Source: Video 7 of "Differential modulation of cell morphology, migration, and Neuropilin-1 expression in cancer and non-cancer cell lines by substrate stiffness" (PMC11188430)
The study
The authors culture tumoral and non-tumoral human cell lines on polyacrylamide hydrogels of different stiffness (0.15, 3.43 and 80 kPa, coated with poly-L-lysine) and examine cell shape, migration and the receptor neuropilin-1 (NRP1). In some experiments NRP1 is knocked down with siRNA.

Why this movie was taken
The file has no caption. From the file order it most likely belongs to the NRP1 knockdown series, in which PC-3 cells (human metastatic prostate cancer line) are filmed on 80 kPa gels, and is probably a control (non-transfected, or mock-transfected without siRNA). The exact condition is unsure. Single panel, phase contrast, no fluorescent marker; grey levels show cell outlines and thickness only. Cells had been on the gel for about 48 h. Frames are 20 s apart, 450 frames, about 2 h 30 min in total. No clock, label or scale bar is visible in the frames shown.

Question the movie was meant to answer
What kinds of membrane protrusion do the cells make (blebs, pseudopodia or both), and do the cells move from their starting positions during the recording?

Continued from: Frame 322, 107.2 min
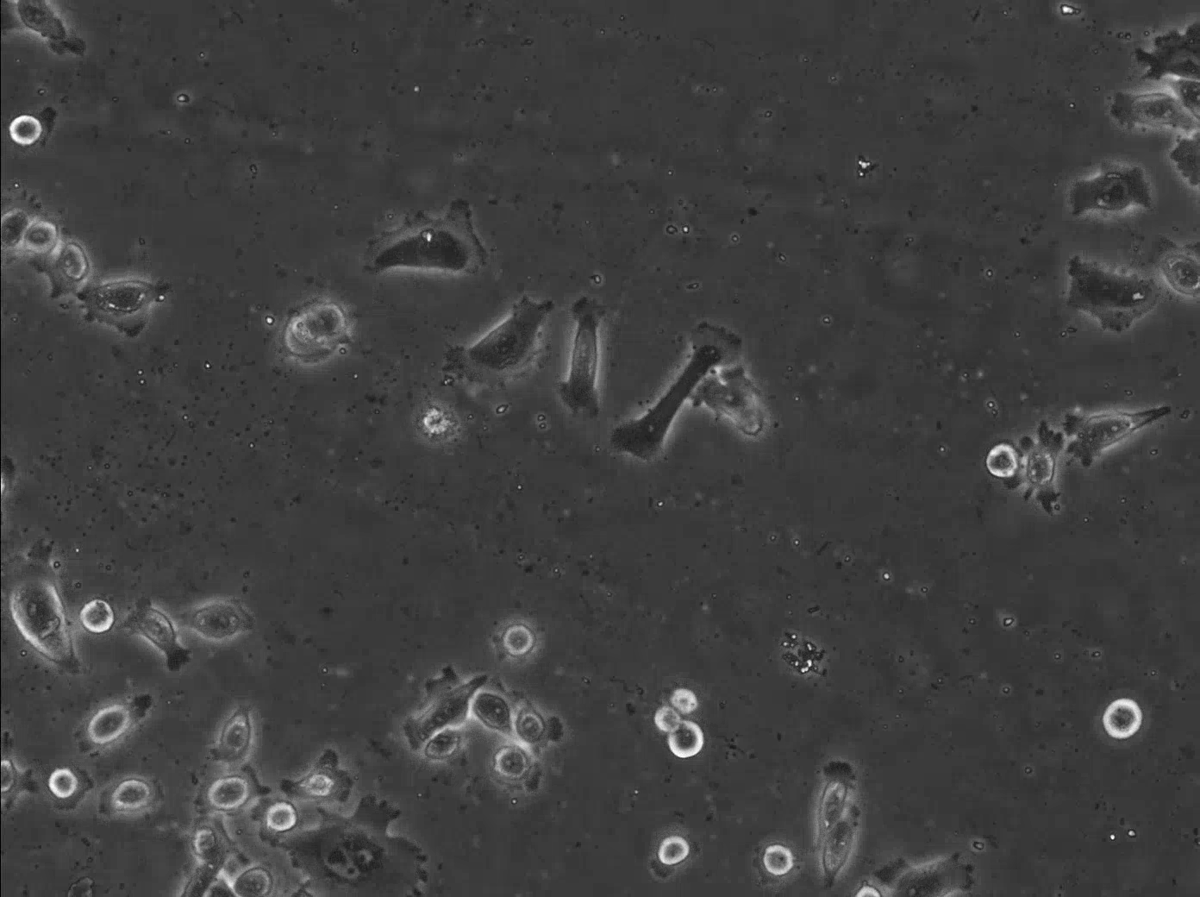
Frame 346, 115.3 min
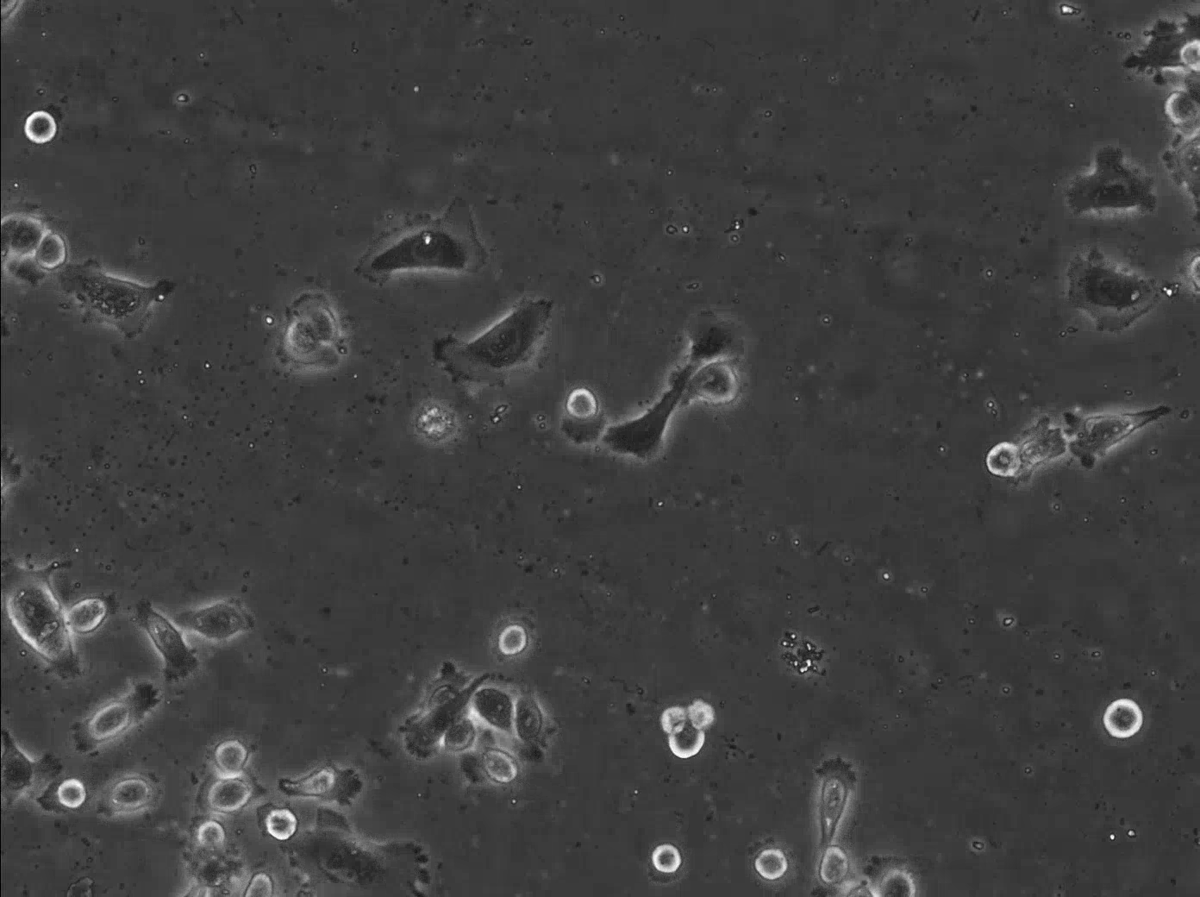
Stored tension again decides where bodies go, and in the central chain it collapses the cell that was pulling both ways. The steep third cell thins its upper end by about 111 min, recoils between 111.2 and 113.9, and rounds beside its lower fan by 115.3. Myosin contraction toward the surviving adhesion probably drives this; the fan shrinks, so the advance is a short step at best. The chain's crumpled right-end cell instead smooths and rounds, supporting folds over blebs, while its long neighbour thins at the waist but keeps both fans.

Elsewhere, attachment is being rebuilt. The round cell beside the large lower-left cell elongates and spreads against it, and the small lobed cell at the right withdraws its lobes by 109.9, then respreads as a thin sheet. A neighbour in the upper-right group rounds by 112.6.

The still-round daughters shift closer together on the lower cell, probably loosely held and passive rather than migrating.

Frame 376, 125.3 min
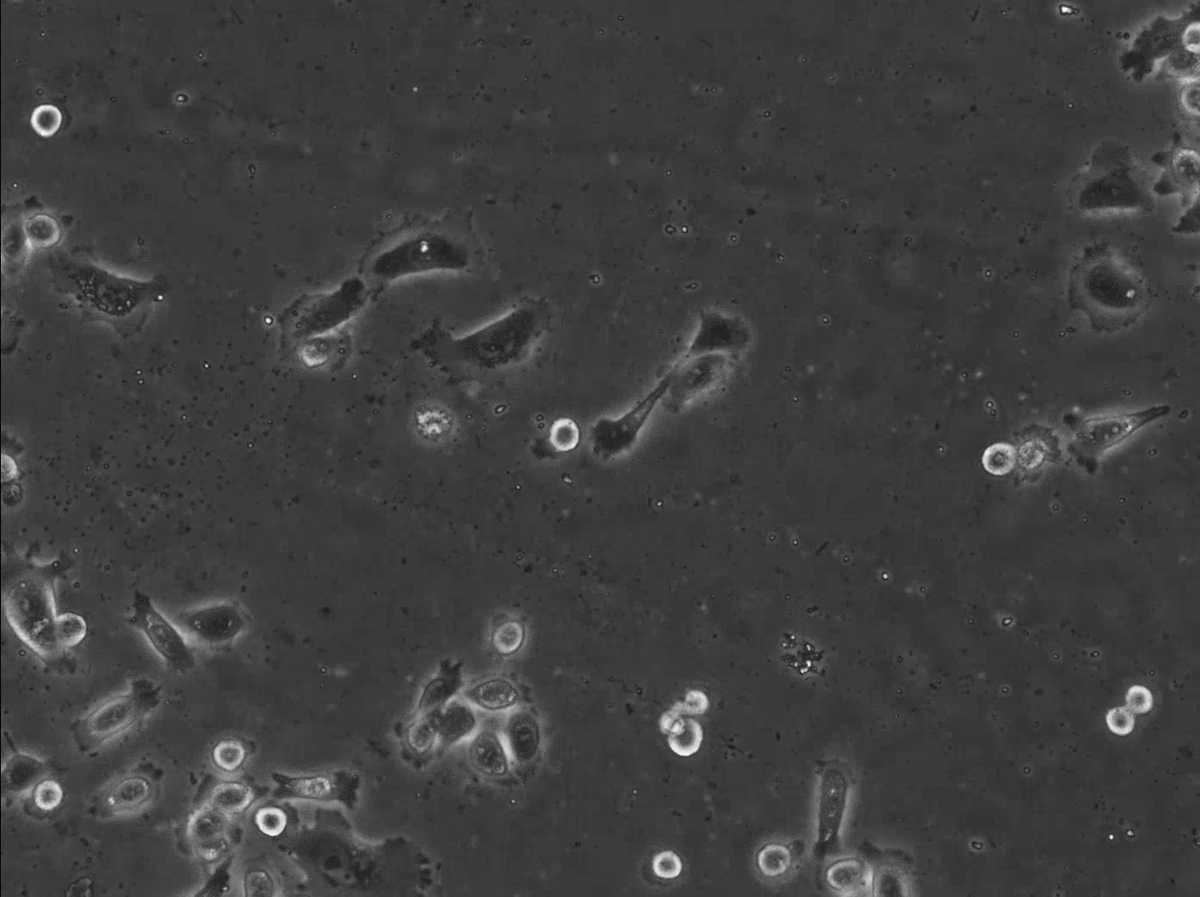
The round cell that was once the right-hand spindle divides. It stays spherical to 118.6 min, elongates by 120.3, narrows at its waist by 121.9 and forms two similar round daughters, still touching, by 125.3. Spindle elongation followed by an actomyosin furrow fits this timing; a bleb would hardly match the parent's remnant in size. The cell had been round since about 50 min, so its rounding was at least partly mitotic, although roughly 70 min is long and weak attachment or a delay in mitosis may have added to it.

In the central chain, the third cell's body slides onto its fan until about 120 min, then a small dark sheet reappears on the far side. Contraction toward an anchored front would produce this short pseudopodial step. The right-end cell flattens and elongates again, while its long neighbour's lower fan narrows.

Above the chain, the collapsed pair again shows two bodies: one extends a dark process from 121.9 min and reaches the crescent-shaped cell by 125.3, so the pile-up was reversible. The lower central cluster flattens into a rosette, probably through renewed spreading. I resolve no bleb cycles.

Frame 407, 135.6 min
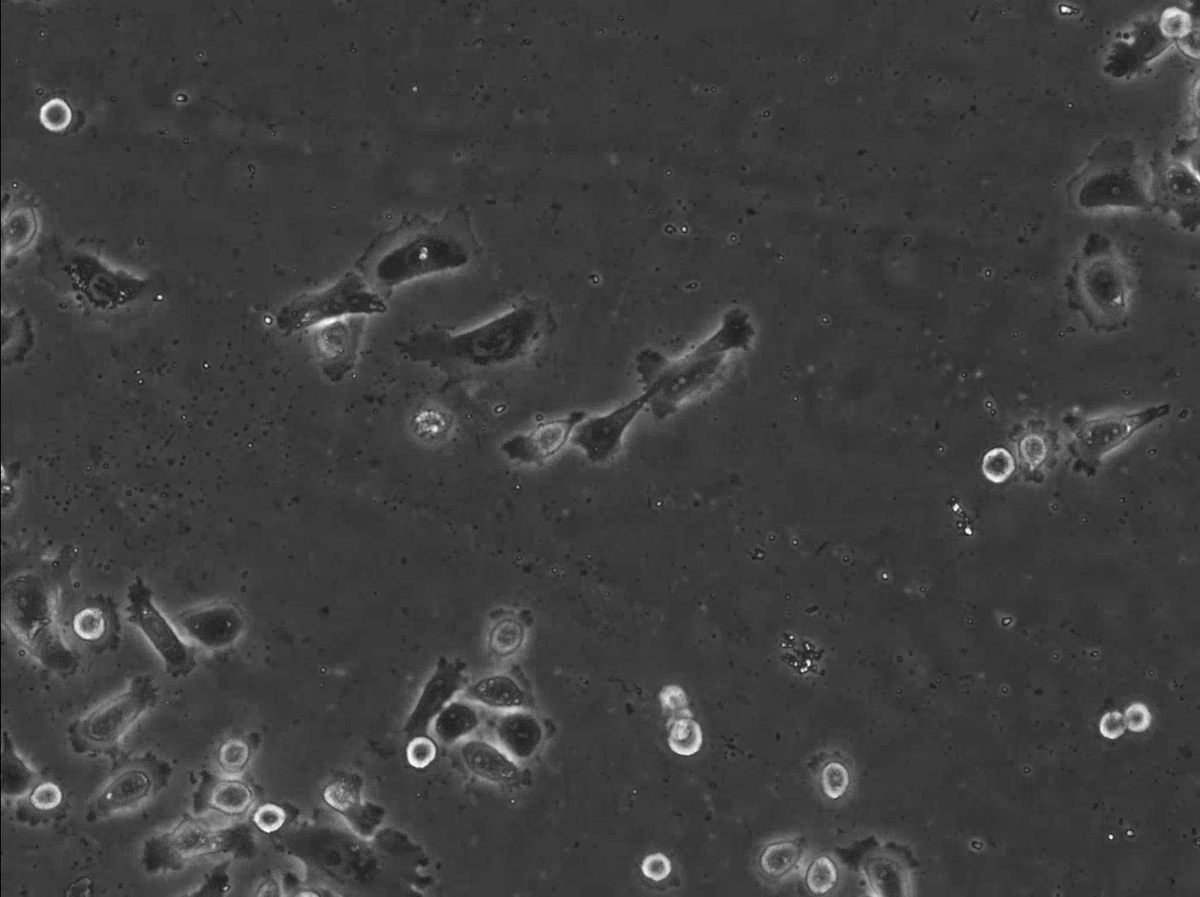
Contact turnover, more than steady migration, still moves the cells. In the central chain, the third cell completes a short pseudopodial step: its round body slides toward its small outer sheet, then flattens from about 132 min and sends a process back that touches its long neighbour by 134. This probably reflects actin-driven spreading at both ends, with the far side anchored first, so further travel may again be limited. The right-end cell adds a ragged lobe.

In the lower central cluster, the outer left cell rounds between 125.3 and 128.6 min, while the four core cells stay spread. Faster recoils follow: the tall spindle at lower right collapses onto its upper attachment between 132.3 and 134.0, leaving its neighbours, and a fan-bearing lower-left cell crumples by 135.6. Myosin tension overcoming adhesions probably explains these.

The round partner of the large lower-left cell parts from it over its own outward sheet. The recent daughters at the right keep round bodies, but they lie slightly apart until about 132 min, and from about 130, some 5 min after they formed, one pushes out a small, shifting dark sheet. Re-adhesion after mitosis has therefore begun. I resolve no bleb cycles.

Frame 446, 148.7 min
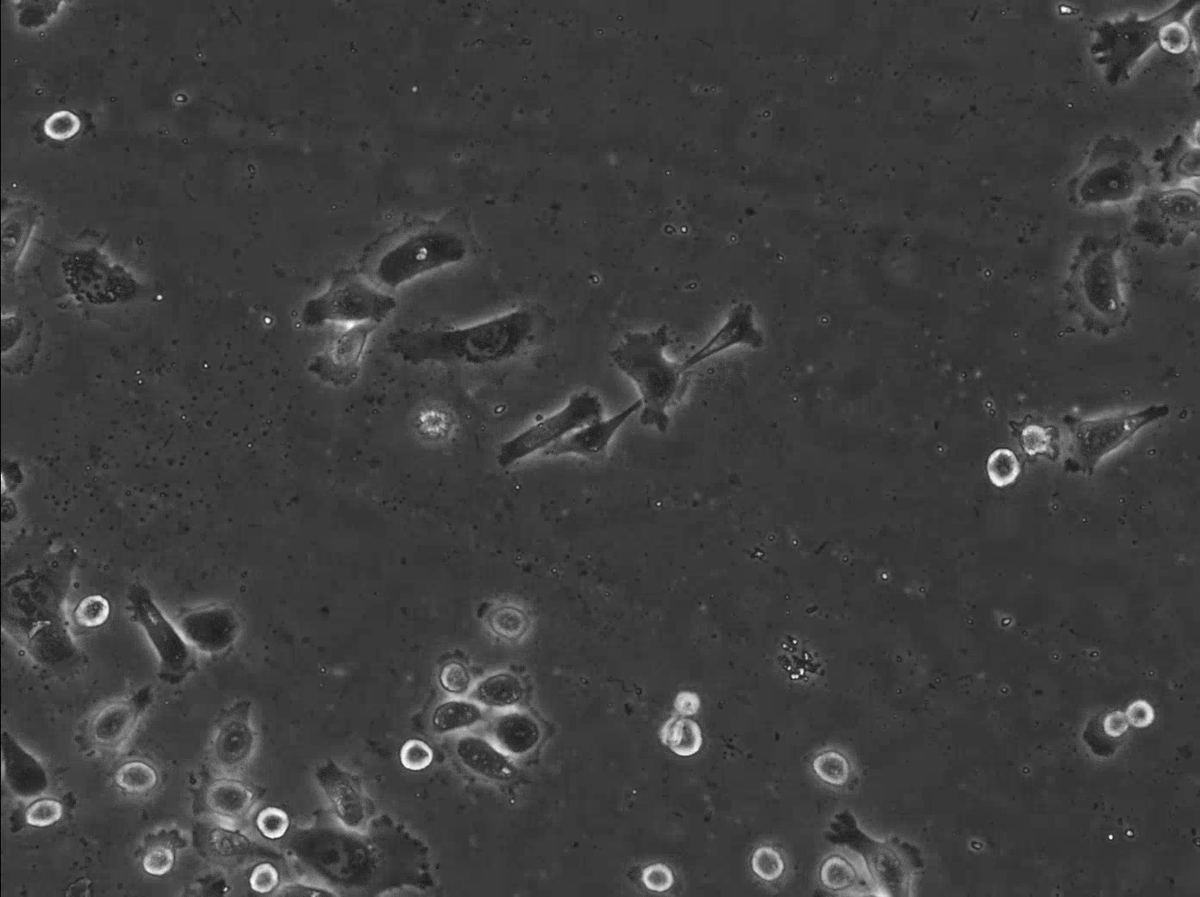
The cells end much as they began, exchanging adhesions in short steps. In the central chain, the third cell loses its round profile and lengthens alongside its long neighbour. The right-end cell gathers its body around its ragged lobe between about 144 and 146 min, while only thin strands still lead to the far fan. Myosin tension is probably pulling it toward the newer anchor, but that fan may belong to the overlapping long neighbour, so two cells separating is possible.

The lower central cluster's dark outer cell recoils onto the core between 142.3 and 144.3, and a spread lower-left cell rounds in the same interval. Nearby, a rounder cell elongates by 142 and the crumpled fan-bearing cell respreads, so attachment remains reversible.

The recent daughter at the right withdraws its first sheet by about 137 min, then sends out new ones from 139 and a broad one by 146.3, consistent with unsteady post-mitotic re-adhesion; the older daughters stay round.

Overall, pseudopodia dominate. I resolve no sustained bleb cycles outside the dying cell, although brief blebs could be missed. Most cells remain near their starting positions, but the chain's third cell now lies about four round-cell diameters from where it began, a distance gained stepwise.

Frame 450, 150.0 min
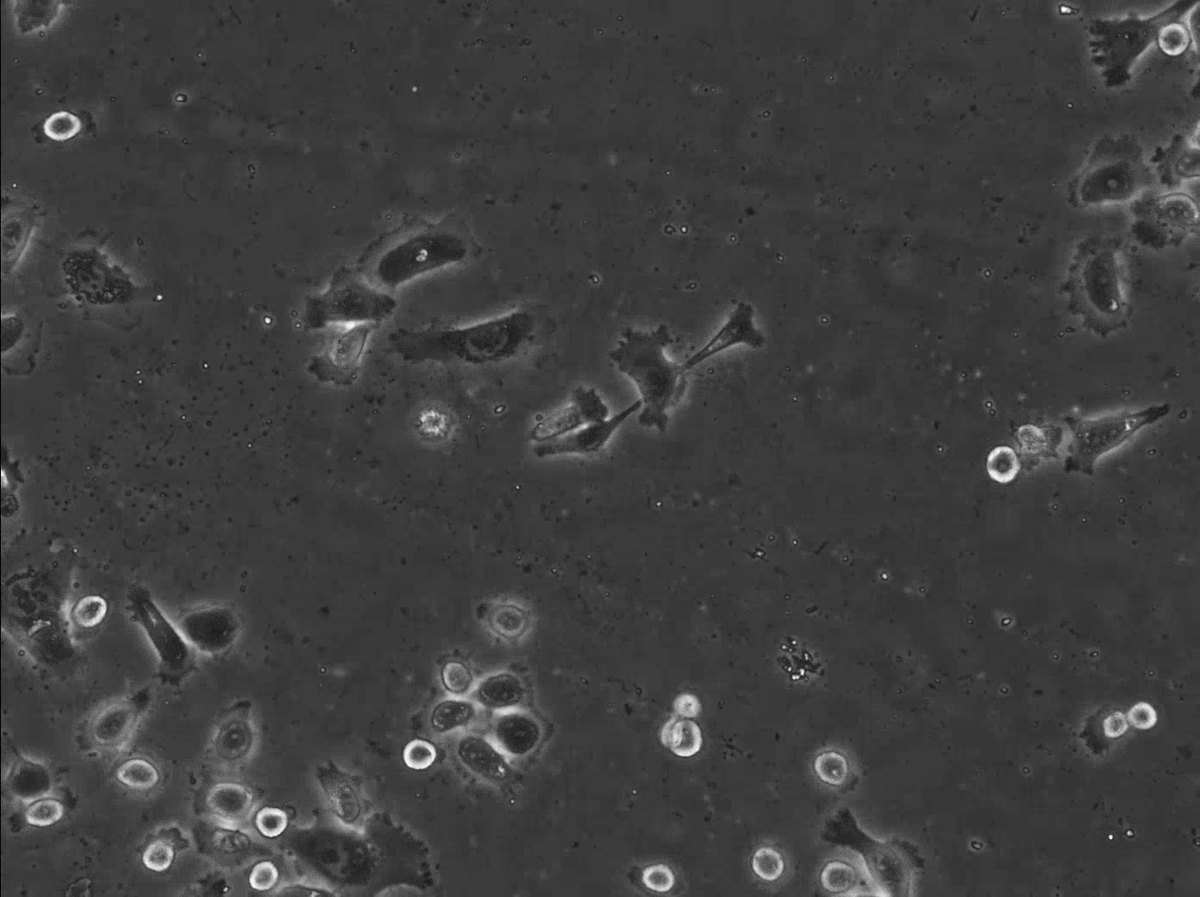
Stored tension decides the last event too: one cell of the side-by-side pair in the central chain, probably the third, loses its outer end. Its tip slips only slightly until 149.7 min, then recoils within a single 20 s frame, and the body shortens and thickens against the end it still holds. Such speed fits adhesions snapping under myosin tension better than active withdrawal. The dark foot now visible beside it probably belongs to its neighbour, uncovered rather than newly extended. A dark cell at the lower-left edge likewise contracts into a rounder body in the final frame, leaving a thin strand, probably a retraction fibre.

The recent daughter at the right does the opposite. Its bright body flattens into its surrounding sheet, supporting renewed actin-driven spreading after division, while its sister stays round.

I resolve no bleb cycles, and the core of the lower central cluster holds still. The recording ends with pseudopodial spreading and recoil, and little net travel for most cells.

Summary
These cells, probably PC-3, balance actin-driven spreading against myosin tension, and adhesion strength probably sets the outcome. Most sheets grow over minutes, while tails often recoil within a minute and several within one 20 s frame. Early on, spindles collapsed (2–3 min) while many cells spread radially, and by 14 min some had fronts and rears. Round cells then spread in their turn (from about 17 min), so rounding was often reversible; in other cells, partial loss of adhesion is enough to trigger actomyosin-driven rounding outside mitosis (PMC10165398).

From about 45 min, rear release pulled bodies into anchored fans, but many of these steps stalled or reversed. The lower central cluster tightened (74–81 min), loosened (90 min) and regrouped as a rosette (125 min).

One cell fragmented, almost certainly by apoptosis (25–39 min). Three divided: one in the lower central cluster (14–16 min), one in the isolated round pair (43–47 min), and the former right-hand spindle (120–125 min), which had been round since about 50 min.

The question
The movie answers this partly. Pseudopodia clearly dominate: scalloped sheets and fans appear at 39.4, 71.8, 107.2 and 150.0 min. The only clear repeated blebbing accompanied death and ended as the granular remnant at 39.4. Isolated bleb-like bulges did follow some recoils, such as the knob on the left-edge cell (1–4 min) and a lower-left cell after 61 min, but they subsided without cycling and may be retraction folds. The small cell at the right at 71.8 has rounded lobes, but they merged into sheets and split again, favouring pseudopodia. Brief blebs could be missed at 20 s intervals, and phase contrast cannot show the cortex.

Most cells stay near their starting positions, but not all. In the central chain, the cell that became third ended about four round-cell diameters from its start, and the isolated round cell that joined the right end about three, in steps of protrusion, rear release and pause. These are rough position readings from single frames, and no scale is given. I saw no smooth, sustained migration. With the condition uncertain, the movie cannot show what NRP1 does.

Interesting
1. The dividing right-hand cell rounded slowly over several minutes, then stayed round for roughly 70 min before elongating at about 120 min. It may have been weakly attached before mitosis, or its spindle checkpoint may have delayed anaphase. It is the same cell throughout, but the cause is open. Histone and tubulin reporters would time mitotic entry and chromosome alignment.

2. Daughters differ in respreading: one from the cluster division flattened within about 14 min, one from the last division put out its first sheet within about 5 min and began to flatten by about 25 min, but the pair born at 47 min stayed round for over 100 min beside or on another round cell. They may lack gel contact or have divided abnormally. The difference is clear, but this is only three divisions. Confocal imaging with adhesion and viability markers, over many divisions, would test it.

3. The cell that died was the small central spindle that recoiled within one frame at about 2.5 min. Detachment may have triggered death (anoikis), or early apoptosis may have released it; blebbing began only some 24 min later. I am sure of the identity, but not of the order. A live caspase-3 reporter with a paxillin marker, with and without caspase inhibition, could separate these.

